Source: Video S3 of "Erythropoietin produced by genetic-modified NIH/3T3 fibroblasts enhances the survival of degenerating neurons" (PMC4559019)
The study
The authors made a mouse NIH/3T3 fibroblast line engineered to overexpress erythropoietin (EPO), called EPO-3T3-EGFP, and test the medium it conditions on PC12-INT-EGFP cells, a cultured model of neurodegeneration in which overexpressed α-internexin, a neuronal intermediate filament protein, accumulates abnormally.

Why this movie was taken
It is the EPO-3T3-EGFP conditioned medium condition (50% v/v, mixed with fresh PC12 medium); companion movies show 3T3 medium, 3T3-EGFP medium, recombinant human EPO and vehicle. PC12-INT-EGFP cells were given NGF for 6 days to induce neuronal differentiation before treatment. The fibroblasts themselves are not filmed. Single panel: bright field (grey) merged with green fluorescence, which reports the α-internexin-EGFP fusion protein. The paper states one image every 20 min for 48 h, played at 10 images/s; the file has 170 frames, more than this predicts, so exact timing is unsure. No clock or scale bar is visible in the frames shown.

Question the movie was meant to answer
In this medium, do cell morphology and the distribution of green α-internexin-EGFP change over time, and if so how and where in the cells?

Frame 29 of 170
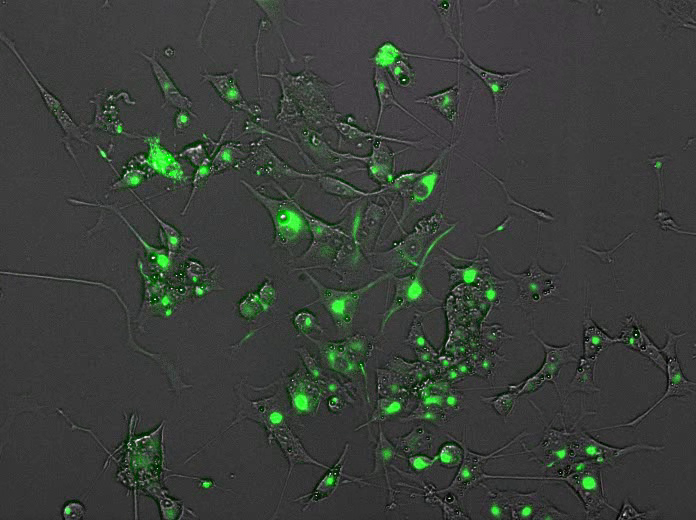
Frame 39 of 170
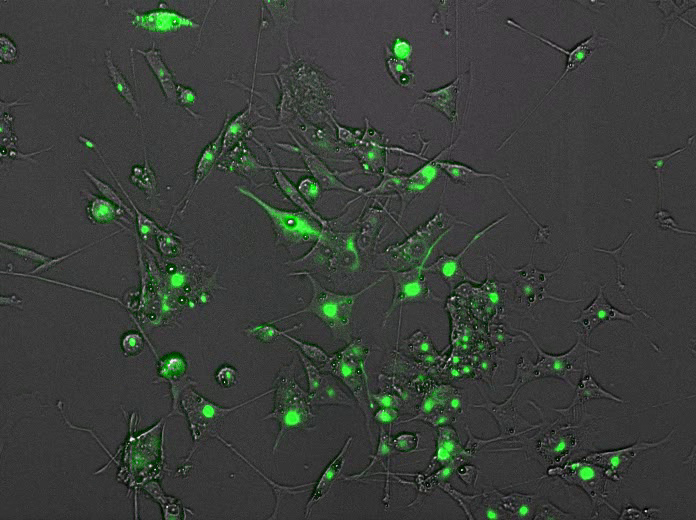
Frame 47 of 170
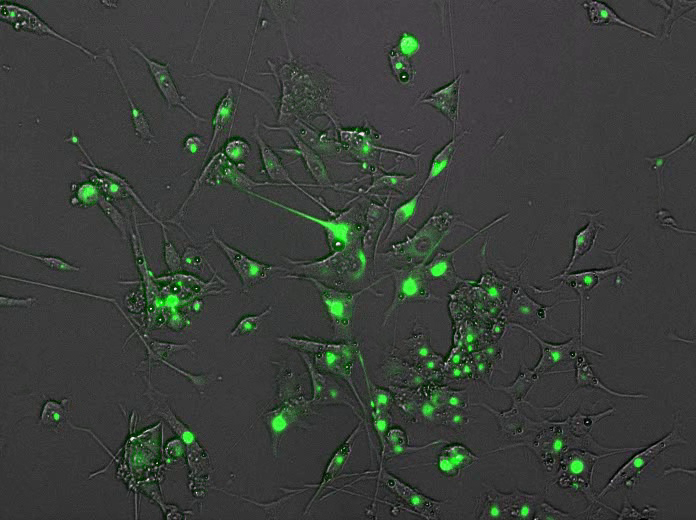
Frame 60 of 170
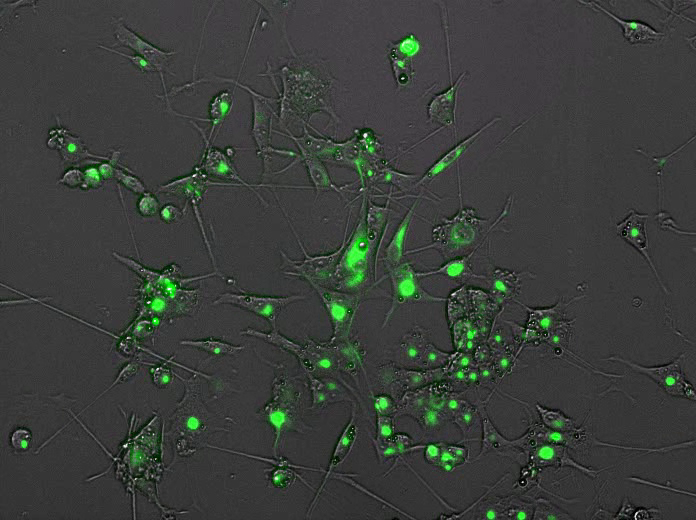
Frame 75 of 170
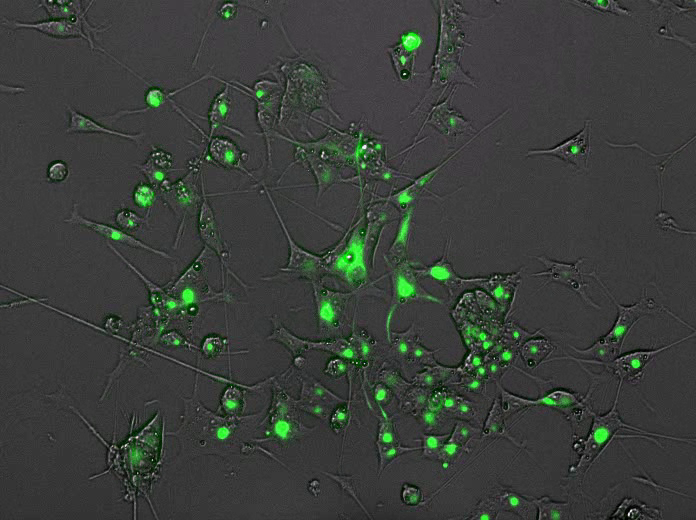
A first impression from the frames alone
Two ways α-internexin passes through division: ring and crescent disperse, large compact inclusions stay discrete and are split. In the frames, the ring-bearing cell (about 43-47) and the crescent-bearing cell (about 101-107) become evenly filled balls before they split, and their daughters carry diffuse or drawn-out protein. In the lower cluster, rounded cells keep a bright discrete mass that appears as two bright bodies (about 24-27 and 31-34). Established: mitotic phosphorylation disassembles many intermediate filaments. Inference: ring and crescent are phosphorylation-sensitive networks, whereas some inclusions resist disassembly. A spindle cell lost a small inclusion at a likely division (126-128), so size or packing may set the outcome.

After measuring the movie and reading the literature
Dividing cells melt some protein clumps, split others
In ten scored divisions of these cultured nerve-like cells, four clumps of a neuronal filament protein spread out of sight as the cell divided, five stayed visible and were split or passed on, and one broke up partway; clump shape did not predict which, and the cause was not tested.

α-Internexin is a neuronal intermediate filament protein that collects as rings, crescents or bright balls when overexpressed in PC12 cells. The missing tests come first: there is no DNA marker, no depth information, no unclipped intensity and no kinase readout, so cause cannot be settled here.

What is seen: in ten scored divisions, four inclusions dispersed, five persisted and one broke up partway. In the EPO-medium movie, a crescent cell rounds at frame 102 and peak green drops from 194 to 105 with total about level. A spindle cell's spot falls from 110 to 41 over frames 126-128, and a compact spot from 169 to 62 at frames 136-137. In vehicle, a compact inclusion falls from 174 to 82. Three lower-cluster cells instead cleave with bright bodies visible; one splits about 71:29 and one nearly evenly. In vehicle one body goes whole with one side, and in hrEPO a wedge is split.

These counts contradict the first reader's shape rule: three of four dispersers were compact, and one of five persisters was a wedge. Both ring cells are clipped, so ring dispersal is unproven.

Brightness before division separates the four from the five, but 194 against 197-202 is no real margin at the clipping level, the cut was chosen afterwards, and the intermediate cell straddles it. A single graded response is equally likely. Three of four dispersers lost their spot at elongation or cleavage and not at rounding, which favours mechanical disruption more than the first reader allowed. Partial re-formation was seen in one of four, in one daughter, and it fluctuated. One measured cell that rounded without dividing kept its inclusion, so rounding alone is not enough.

Mitotic phosphorylation is plausible from work on vimentin (abstracts) but untested, and GSK-3β inhibition disaggregates this same protein.

The paper text passages, Figures 3 and 4 and the supplement text do not report division; the Fig S3 picture could not be opened. Dispersal in vehicle means that brief disaggregation is not exclusive to EPO, though it says nothing against transport into neurites. The nearest opened paper, on polyglutamine aggresomes, already shows persistence and one-sided inheritance. What is left as new is a small count of α-internexin inclusions dispersing at division: a new case of a known kind.

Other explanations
1. One graded response plus display clipping: dense bodies also shed protein but stay above the clip level. For: clipping is present; the intermediate case; the 29% share of the f24 inclusion dims from peak 191 to 101. Against: sharp separate bodies after cleavage in the persisters. Probability about 0.5, and not excluded.

2. Mechanical disruption at elongation or cleavage. For: in 3 of 4 dispersers (spindle, f136, vehicle) loss comes at elongation/cleavage, the spot still being visible in the round cell. Against: in 1 of 4, the crescent, it is gone in the round cell. Probability about 0.35 as a contributor; this also counts against a simple early-mitosis kinase reading.

3. Focus change. Against: the non-dividing round cell, and retention in the round cell before loss. No z-stack, so not excluded for the smallest spots. Probability about 0.1.

4. Some events are death or overlap, not division. For: blebbing at f30 and in the vehicle f68 event; no DNA marker. Against: furrow and two re-spreading daughters at f24-28 and f31-36. Probability about 0.1 for the set, higher for vehicle f68.

5. EPO effect. Against: both outcomes in vehicle. Too few events to compare rates. Probability about 0.03.

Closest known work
Nearest opened: PMC1750924 (passages). Polyglutamine aggresomes persist through mitosis and go to one daughter; cells with multiple inclusions can pass them to both. Same: persistence and one-sided or shared inheritance. Left as new: the protein is α-internexin-EGFP, and 4 of 10 inclusions dispersed at division; the passages read do not describe dissolution.

PMC3428284 (opened, passages): internexin-EGFP in PC12 cells disaggregates when GSK-3β is inhibited. Same protein and cell model; the cause is a drug, and no mitosis passage was returned. It also runs against a simple 'phosphorylation dissolves it' reading.

Abstracts only, not opened: PMC3861614, PMC6769829 (mitotic vimentin phosphorylation and cytokinesis), PMC10506380 (phosphorylation and reversible filament assembly), PMC7840912 (dynamic mutant keratin granules).

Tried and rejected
Shape as the rule: rejected (3 of 4 dispersers compact, 1 of 5 persisters a wedge). Area alone: overlaps. Brightness: separates 4 from 5 but by a margin inside the clipping range, so not accepted as shown. Rounding alone: rejected by one measured cell. Medium effect: rejected by vehicle. Survey of transient round cells (395 candidates in main, 173/199/133/136 in the others), judged by eye and incomplete, so 4/5/1 are counts, not rates. Two faint crescent cells in main (f27 and about f146-152) look dispersed but are near background (f27 peak 57 to 42, then 50) and were not scored. The dim green cell at f20-33 was diffuse before cleavage. Bright motile cells at f103 and f161 and 3T3-EGFP divisions at f42 and f54: overlap or clipping. No near-identical consecutive frames in main.

